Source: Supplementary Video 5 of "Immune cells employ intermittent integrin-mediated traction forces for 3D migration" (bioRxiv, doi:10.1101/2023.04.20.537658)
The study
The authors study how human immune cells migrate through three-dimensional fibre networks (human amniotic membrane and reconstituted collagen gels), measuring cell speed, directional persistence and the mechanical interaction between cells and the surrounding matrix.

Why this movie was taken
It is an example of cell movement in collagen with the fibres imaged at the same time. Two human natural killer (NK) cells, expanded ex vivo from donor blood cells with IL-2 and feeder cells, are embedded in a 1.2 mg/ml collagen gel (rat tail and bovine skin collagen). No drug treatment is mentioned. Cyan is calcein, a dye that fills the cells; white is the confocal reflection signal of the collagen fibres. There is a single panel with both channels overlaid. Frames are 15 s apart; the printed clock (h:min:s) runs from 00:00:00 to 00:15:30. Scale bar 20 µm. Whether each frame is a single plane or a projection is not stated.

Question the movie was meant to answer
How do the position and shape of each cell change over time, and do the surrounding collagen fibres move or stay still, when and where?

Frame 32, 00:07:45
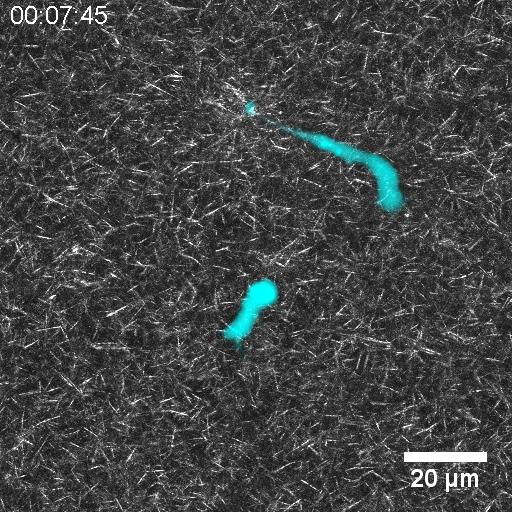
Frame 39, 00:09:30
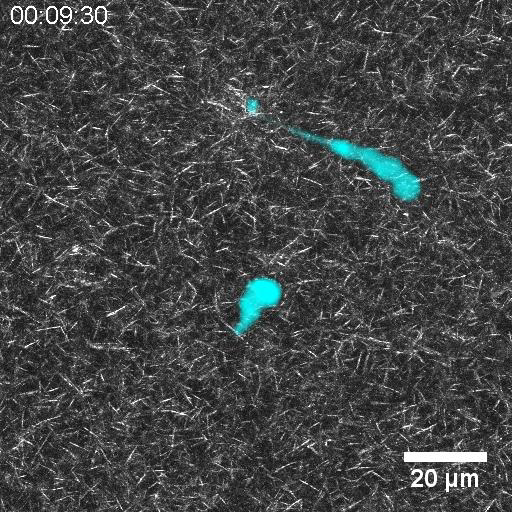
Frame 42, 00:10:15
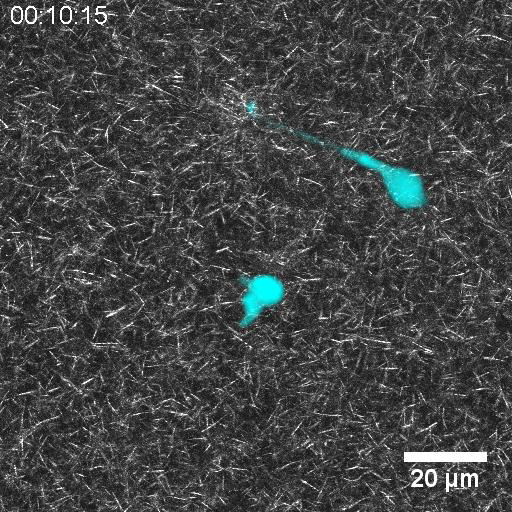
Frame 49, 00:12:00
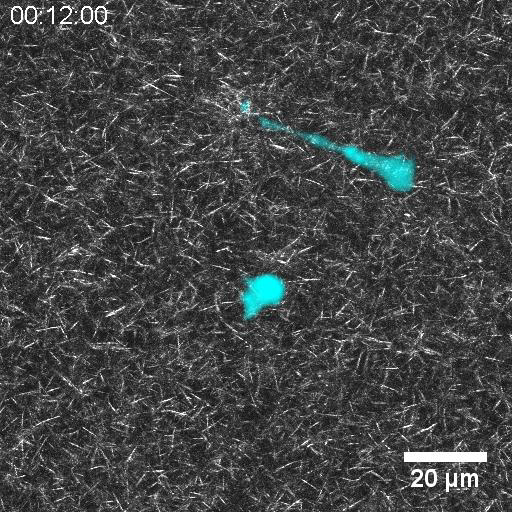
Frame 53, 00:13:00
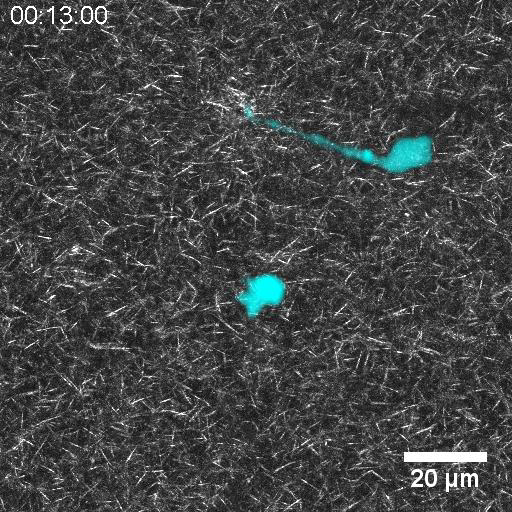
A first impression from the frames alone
The front appears leashed: it sweeps sideways at a roughly constant distance from the anchor until the rear is freed. Seen: between about 00:07:45 and 00:13:15 the front turns downward, retracts, goes sideways and then turns the other way, yet its tip stays roughly 43–49 µm from the rear knob by my rough reading of the frames. It gains almost no distance while it explores an arc. Inference: the limit may be set by tether length or tension, so retractions that look like path choice or tight pores could be the leash running out. This would make rear anchoring a control on search geometry. Coincidence of pore positions could give the same pattern in one cell.

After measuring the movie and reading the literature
Stuck immune cell: is its front on a leash?
In one immune cell whose tail was stuck in collagen, the front searched sideways without net gain in distance, but its tail changed length and freeing the tail did not promptly let the front go further, so a fixed leash is unlikely.

This rests on one tethered cell and one release; the decisive tests, many anchored cells and tail cutting, cannot be run here.

The upper NK cell leaves a bright rear knob in the collagen and stretches a thin tail behind its body. The first reader saw the front swing through an arc at nearly constant distance from that knob. Measurement broadly agrees: from frame 32 to 54 the tip lies 41.7-48.5 µm away, mean 45.5, while its direction covers 25 degrees and net outward gain is close to zero.

The leash inference fares less well. The front falls back to 41.7, goes out to 48.5, returns to 44 and goes out again; shuffling the signs of its radial steps gives as narrow a range in 30% of trials. In the leash's favour, the knob is among the best 1.7% of possible arc centres, but this fades to 39% and 17% when the window is halved.

The tail is not a fixed length. The bright neck between tail and body lies 20.7 to 31.8 µm from the anchor and shuttles in and out.

Fibre displacement, my proxy for pull, does not follow radius. Fibres behind the cell move forwards by up to 2.4 µm and those ahead move backwards by up to 1.2 µm. Between frames 42 and 47 both relax by about half while the tip remains near 48 µm; neck and tip then fall back. By frame 54 rear displacement is high again at only 43 µm, though the front fibres have not followed. Same-time rank correlation is -0.06. Loss of front grip or of contraction could explain the relaxation; neither is tested.

At frames 54-56 the rear frees and the fibres recoil. The front does not surge: it repeats a downward sweep and passes its former maximum only at frame 62, about two minutes later. It does gain 7.8 µm by frame 63, so a soft brake remains possible. In Movie 4 one cell of the same kind forks and turns without a long tether. None of the five other movies opened contains a comparable tethered cell.

The authors report the main event: the uropod sits in a narrow pore, the cell pulls hard, frees it and moves on. They show deformation preceding faster movement. I found no plot of front-anchor distance. Nearest known are neutrophils with stuck uropods and active fronts; path search with entanglement and tension limiting protrusion are also published.

For this cell, the stalled advance is real, rear lodging is a plausible but untested cause, and a geometric leash is unlikely.

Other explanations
1. Fixed-length leash, about 5%. For: near-zero net gain, nearly straight cell, anchor in the best 1.7% of centres. Against: neck distance varies 21-32 µm; the old maximum is passed only 2 min after release.
2. Soft tension brake, about 15%. For: no net gain in 5.5 min, then +7.8 µm in 2.25 min after release; centroid likewise. Against: radius is 47-48 µm at half fibre pull (46-47) but 43 µm at high pull (54); the front advanced faster while anchored (37-43: 6.7 µm in 1.5 min) than after release.
3. Local pores or fork choice alone, about 17%. For: sweeping continues after release; Movie 4 front turns without a tether. Against: advance resumes after release. Pores were not resolved.
4. Artefact (drift, threshold, out-of-plane motion), about 3%. Drift and thresholds checked; out-of-plane motion not.
Geometry contributes to all: a reference point 45 µm away is insensitive to sideways travel. Ring points on the opposite side of the arc give SD 2.2 µm, not far from the anchor's 1.86. It does not explain the stall.

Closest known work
Nearest opened: PMC3808352: filamin-A-null neutrophils with poor uropod retraction are over twice as long, migrate slower, and keep pseudopod extension; it also cites anchored, stretched tails after MLCK inhibition. Same: active front, stuck rear. Differs: 2D, genetic, no radius or arc. What is left as new: only this 1 cell's distance, angle and fibre traces in 3D collagen.
PMC7265309 (opened): dendritic cells explore with several protrusions and must avoid entanglement. Differs: microtubule control, no leash.
PMC4900667 (opened): membrane tension as a long-range inhibitor of neutrophil protrusion, citing Houk et al. 2012. Closest mechanism for a soft brake; no matrix anchor or search arc.
PMC6863396 (opened): low rear tension drives rapid rear retraction in 3D matrix; not a front limit.
PMC3308728 (Houk et al.; attempted, not available): lead only.
PMC9630475 (abstract opening only): infected neutrophils with a uropod retraction defect.

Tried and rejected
Fixed-radius leash: rejected by variable neck distance. Radius set by fibre pull at the same time: no correlation. Unusually narrow radial range: sign-shuffle P=0.30; tangential range also ordinary, 75% of surrogates equal or smaller. Immediate surge after release: absent. Anchor as centre: inconclusive, top 1.7% of centres for the whole window but not in its halves; my first report called this a rejection, which was too strong. A lagged correlation (up to r=-0.92 in a scan of 13 lags, about 18 autocorrelated points) was not used; its sign is not explained. Automatic body-start measure was noisy and replaced by neck tracking. Fibre tracking at the rear before about frame 13 had low peak correlation and is not used; later peaks in a check were still modest, about 0.3-0.4.

